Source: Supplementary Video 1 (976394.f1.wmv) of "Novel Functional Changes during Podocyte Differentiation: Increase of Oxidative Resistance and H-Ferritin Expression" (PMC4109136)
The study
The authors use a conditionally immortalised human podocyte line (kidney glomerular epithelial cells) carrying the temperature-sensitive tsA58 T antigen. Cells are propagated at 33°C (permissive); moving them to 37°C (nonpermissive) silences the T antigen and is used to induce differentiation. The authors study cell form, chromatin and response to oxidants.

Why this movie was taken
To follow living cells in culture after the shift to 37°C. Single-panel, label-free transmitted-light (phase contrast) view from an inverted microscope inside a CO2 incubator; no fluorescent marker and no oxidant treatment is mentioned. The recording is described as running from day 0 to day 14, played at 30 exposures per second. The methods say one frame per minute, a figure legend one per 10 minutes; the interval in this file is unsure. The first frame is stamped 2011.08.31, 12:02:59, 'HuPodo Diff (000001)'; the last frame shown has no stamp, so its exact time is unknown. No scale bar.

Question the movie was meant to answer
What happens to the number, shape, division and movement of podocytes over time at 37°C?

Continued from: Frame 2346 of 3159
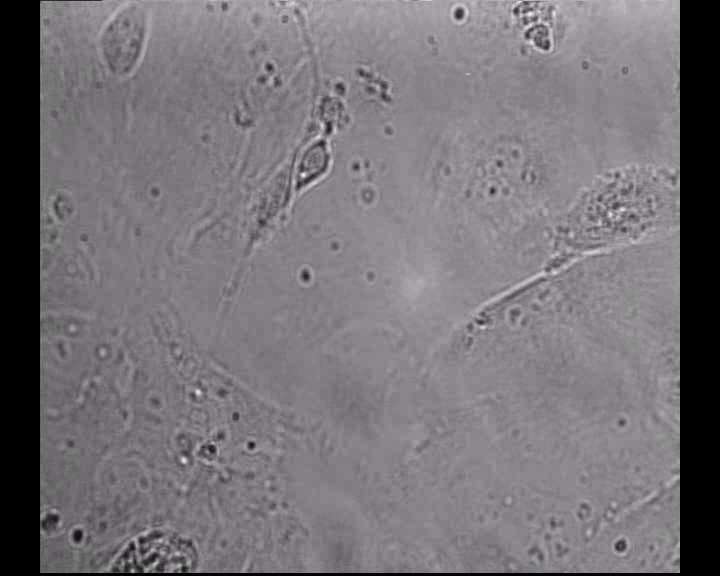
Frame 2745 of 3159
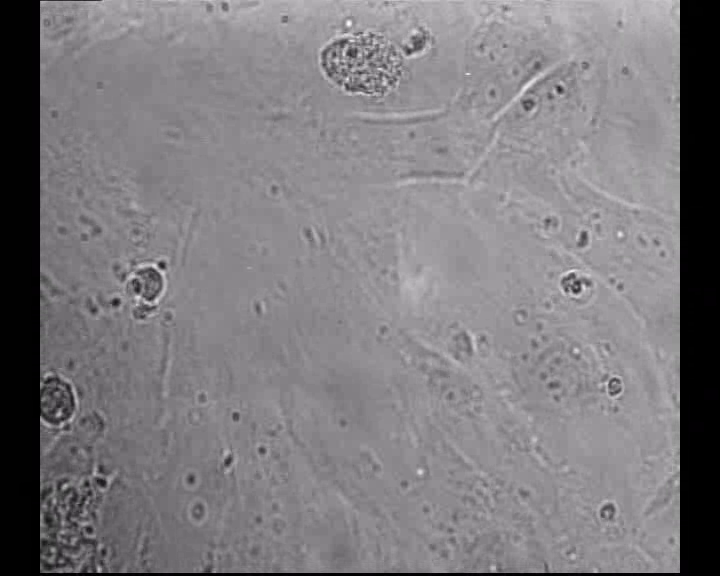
The podocyte population appears largely arrested but not static by about 11 days, if the frame interval has stayed constant: a thin, flat sheet persists while smaller cells round up, contract or die on it. I see no metaphase plate, furrow or matched daughters, as expected after T antigen loss. A spindle cell near the top does round into a sphere with a dark centre for about an hour near midday on 11 September; its outcome cannot be traced, so one mitosis cannot be excluded.

The refractile spindle cell from before shortens and breaks into beads and strands within about three hours, and the taut process beside the granular cell fades. Three compact bodies then appear in turn near the centre, and they are different cells. A granular lens holds its place for about three hours and then flattens where it lies, so it was living and re-adhering. A smooth sphere shrinks to a small dark body within an hour, as a dying cell or drifting remnant would. A third body rounds up beside a beaded, granular cell, becomes lemon-shaped and moves across the sheet for about six hours before it is lost.

By the end, a large, coarsely granular oval lies near the top with a small dark body against it, and shrunken, beaded bodies are scattered over flat cells. Straight ridges nearby, two joined at an angle, are probably actin-rich edges under myosin tension, or cell overlaps. Foot-process-like interdigitation is still absent.

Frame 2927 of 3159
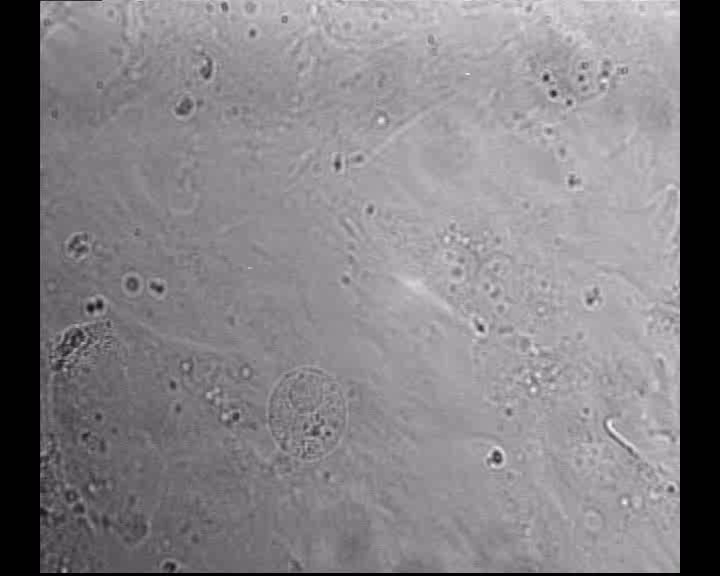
The podocyte sheet persists to about 12 days, but cells on it keep shrinking, swelling or being lost, over roughly 18 hours if the interval held. Late on, a large, pale body with a thin circular rim appears, its vesicles and granules bunched on one side. It is absent one view (36 minutes) earlier, and blurred, out-of-focus bodies float past within about an hour before, so it was probably carried in from elsewhere and did not swell in place. Low refractility and ballooned form suggest water entry through a failing membrane, as in oncosis or secondary necrosis, though a loosely attached living cell is possible. I see no plate, furrow or matched daughters.

The large granular oval first becomes rounder and more refractile, which suggests contraction; a later flat granular patch nearby could be its re-spreading or breakdown. The granular mass at the lower left diminishes.

Beneath, a flat cell right of centre keeps its cluster of vesicles for hours, as a strongly adherent, arrested cell would. Its neighbours' taut edges come and go, including a wedge-shaped cell's curved margin, so actomyosin tension and adhesion turnover continue. Foot-process-like interdigitation remains absent.

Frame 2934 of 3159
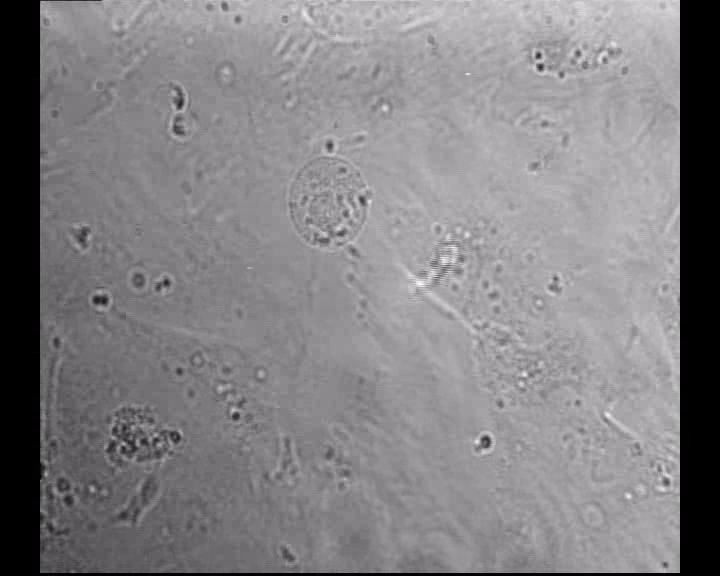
The ballooned cell is probably no longer anchored to the podocyte sheet. Over about 36 minutes, if the interval held, a body with the same size and thin circular rim has travelled about two and a half of its own diameters across the flat cells, with no lamella or tail. It was therefore probably drifting or rolling rather than crawling, which makes a firmly adherent living cell less likely. Its granules, bunched on one side before, now lie mostly around a paler centre, through rolling or loose movement in dilute cytoplasm. The rim is still continuous, so oncotic swelling is plausible but rupture is not shown.

A coarsely granular mass near the left edge is replaced by a rounder, lobed one further inside the field. If it is the same cell, it has contracted and shifted, but dying and stressed cells would look alike.

Beneath, the vesicle-rich flat cell stays in place, while a small tapered cell or retracting edge appears below the lobed mass. The sheet is thus still remodelling, with no division visible.

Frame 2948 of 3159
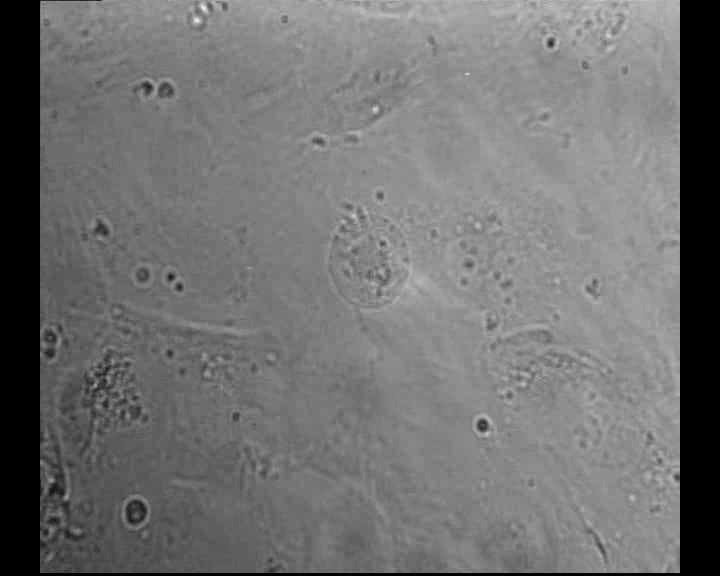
The ballooned podocyte keeps sliding over the sheet, but more slowly: about one of its own diameters over roughly 80 minutes if the interval held, still without a lamella or tail. Its granules shift to one pole, and some now lie at or just beyond a fainter rim. That could be an early membrane breach with contents spilling, but blebs or debris stuck to the outside would look similar, and most of the rim is intact.

The lobed granular mass loosens from a compact form into a wedge, then draws out a thin process. Re-adhesion and spreading under tension is likely, which makes a dying cell less likely there. The tapered cell below it is lost early as a small, smooth sphere appears nearby and then moves away; I cannot link them.

In the sheet, the straight ridge beside the vesicle-rich flat cell fades, while arched edges form across its granular neighbour and another taut edge sharpens at the left. Adhesion and actomyosin tension are therefore still turning over. No division is visible.

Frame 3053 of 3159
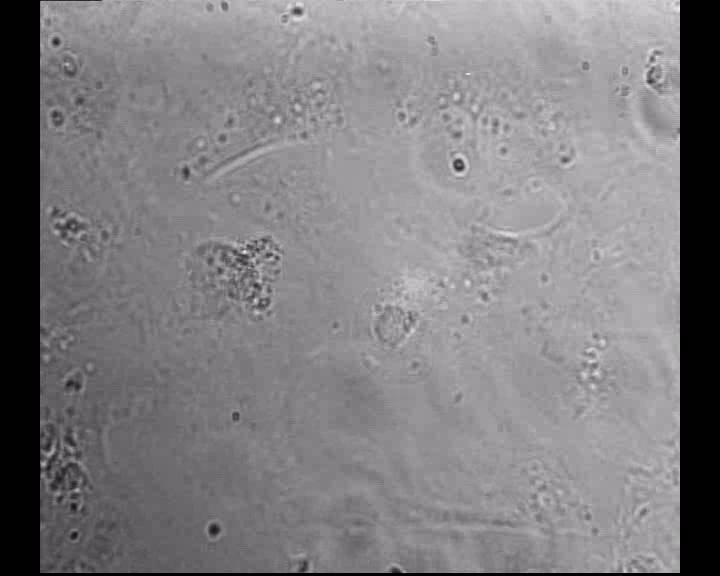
The ballooned podocyte collapses over about 10.5 hours, if the interval held. It stays near the vesicle-rich flat cell, and its rim fades within about four hours, leaving a small pale oval with dark granules that can be followed to the end. The rim could be a swollen membrane that failed, leaving nucleus and residue, which would fit secondary necrosis. The persistence of a compact oval for hours also allows a living cell that lost fluid and re-adhered; no viability marker decides.

The lobed granular cell instead behaves as a living one. It nearly stalls at first, then moves inward steadily, ending as a bunched granular wedge with a paler, flatter skirt. Crawling is likely, though neighbours could carry it, since a vesicle-rich cell beside it moves the same way. The vesicle-rich flat cell right of centre also seems to shift, so my "stays in place" held only briefly.

At the right edge, a rounded doublet is replaced by a granular body beside a smooth, pale swelling, suggesting blebbing rather than matched daughters. Taut edges keep re-forming; no division is clear.

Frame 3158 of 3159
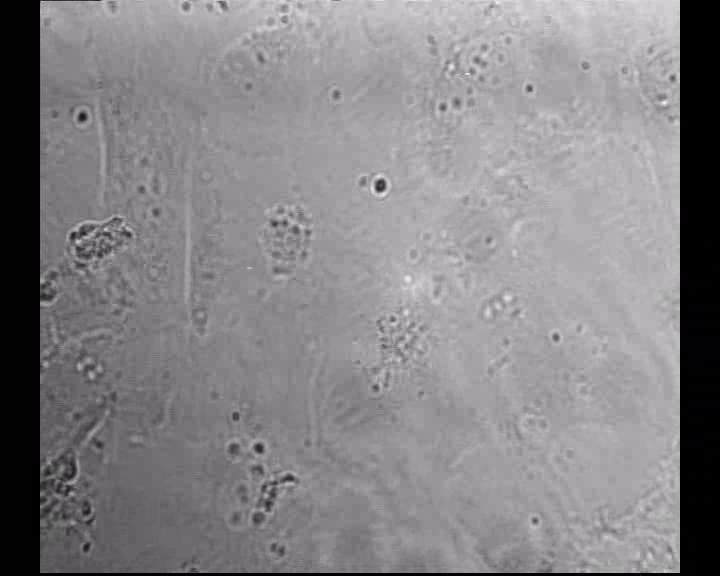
The podocyte sheet ends the recording, at about 13 days if the interval held, flat and apparently non-dividing but still mobile. The granular wedge-shaped cell gathers its skirt into a compact body, reverses course and moves to the left margin, ending irregular and refractile. Crawling on weakened adhesions, or carriage by the sheet, would fit. Late on, a small oval cell to its right becomes a coarsely granular body within about 36 minutes, so cells are still rounding, blebbing or vacuolating at the end.

Two earlier readings of death weaken. The pale oval I linked to the ballooned cell's residue flares abruptly into a granular patch that shifts back and forth as a unit, more like the vesicle-rich centre of a living flat cell. The swelling at the right edge is probably the rounded cell that then flattens there, showing re-adhesion rather than terminal blebbing.

The long taut ridge steepens and vanishes; two new ridges later form, probably through renewed actomyosin tension. A beaded chain entering from below suggests apoptosis elsewhere. No mitosis or foot-process-like interdigitation is visible, consistent with arrest but not proof of mature differentiation.

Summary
Podocyte shape reflects integrin adhesion and actomyosin tension, while T antigen overrides p53 and Rb until 37°C removes it. Sparse, rounded cells spread within about two hours of the start, then polarised and migrated over the first day. From about 20 hours they divided repeatedly, with metaphase plates, furrows and flattening daughters seen on through about 68 hours and a last probable case at 73. By 75.6 hours the cells had formed a nearly continuous, thin, overlapping sheet, and no clear division was seen afterwards. Deaths began during the dividing phase. From about 78 hours granular, vacuolated cells accumulated, until most dense bodies vanished together at about 123 hours, probably by detachment. Thereafter broad flat cells persisted, probably enlarged. Smaller ones rounded, re-spread or died on top; some stayed round or lobed for many hours without dividing. Taut edges kept forming and dissolving to the end, about 13 days in if the interval held. Stamped frames fit six minutes per movie frame; late timing is unstamped.

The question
The movie answers this partly. Cell number rose from about fifteen (frame 1) to more than twenty visible nuclei (frame 757), with division contributing; later counts are unreliable because thin cells overlap. Shape changed from round to spread and angular (frames 1 to 113), then to very flat (frames 757 to 3158). Division is clear from about frame 199 to 685 (20 to 68 hours) and probable at 73 hours. Later two-lobed bodies, including a pair at about 177 hours, became single again and did not divide visibly. This fits delayed arrest, though a brief or off-field mitosis could be missed, and with no 33°C control temperature cannot be separated from crowding. Movement continued throughout, slower in broad cells. Foot-process-like interdigitation never appeared, so mature differentiation is not shown.

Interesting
First, division continued for about three days and then stopped being visible as the sheet closed. T antigen activity may fade slowly, or contact inhibition may impose the final stop. The timing is clear in this one field; the cause is not. FUCCI imaging with T antigen staining, at low and high density and at both temperatures, would test this.

Second, vacuolated granular cells accumulated from about 78 hours, and most dense bodies were lost within one 36-minute step at about 123 hours. One flat cell filled with granules after a corpse broke up against it, so uptake of dead neighbours is possible, as are autophagy and p53-driven stress. The build-up and sudden loss are clear; a wash or medium change is a guess. LC3 and lysosome reporters, annexin V, caspase-3 staining and p53 knockdown, with recorded medium changes, would separate these.

Third, taut ridges on apparently non-dividing cells came and went, some within an hour, even late. Arrest may therefore leave adhesion and actomyosin turnover intact. The turnover is clear, but some ridges may be overlapping cell edges. Live actin and paxillin imaging, with ROCK or myosin II inhibition, would test this.

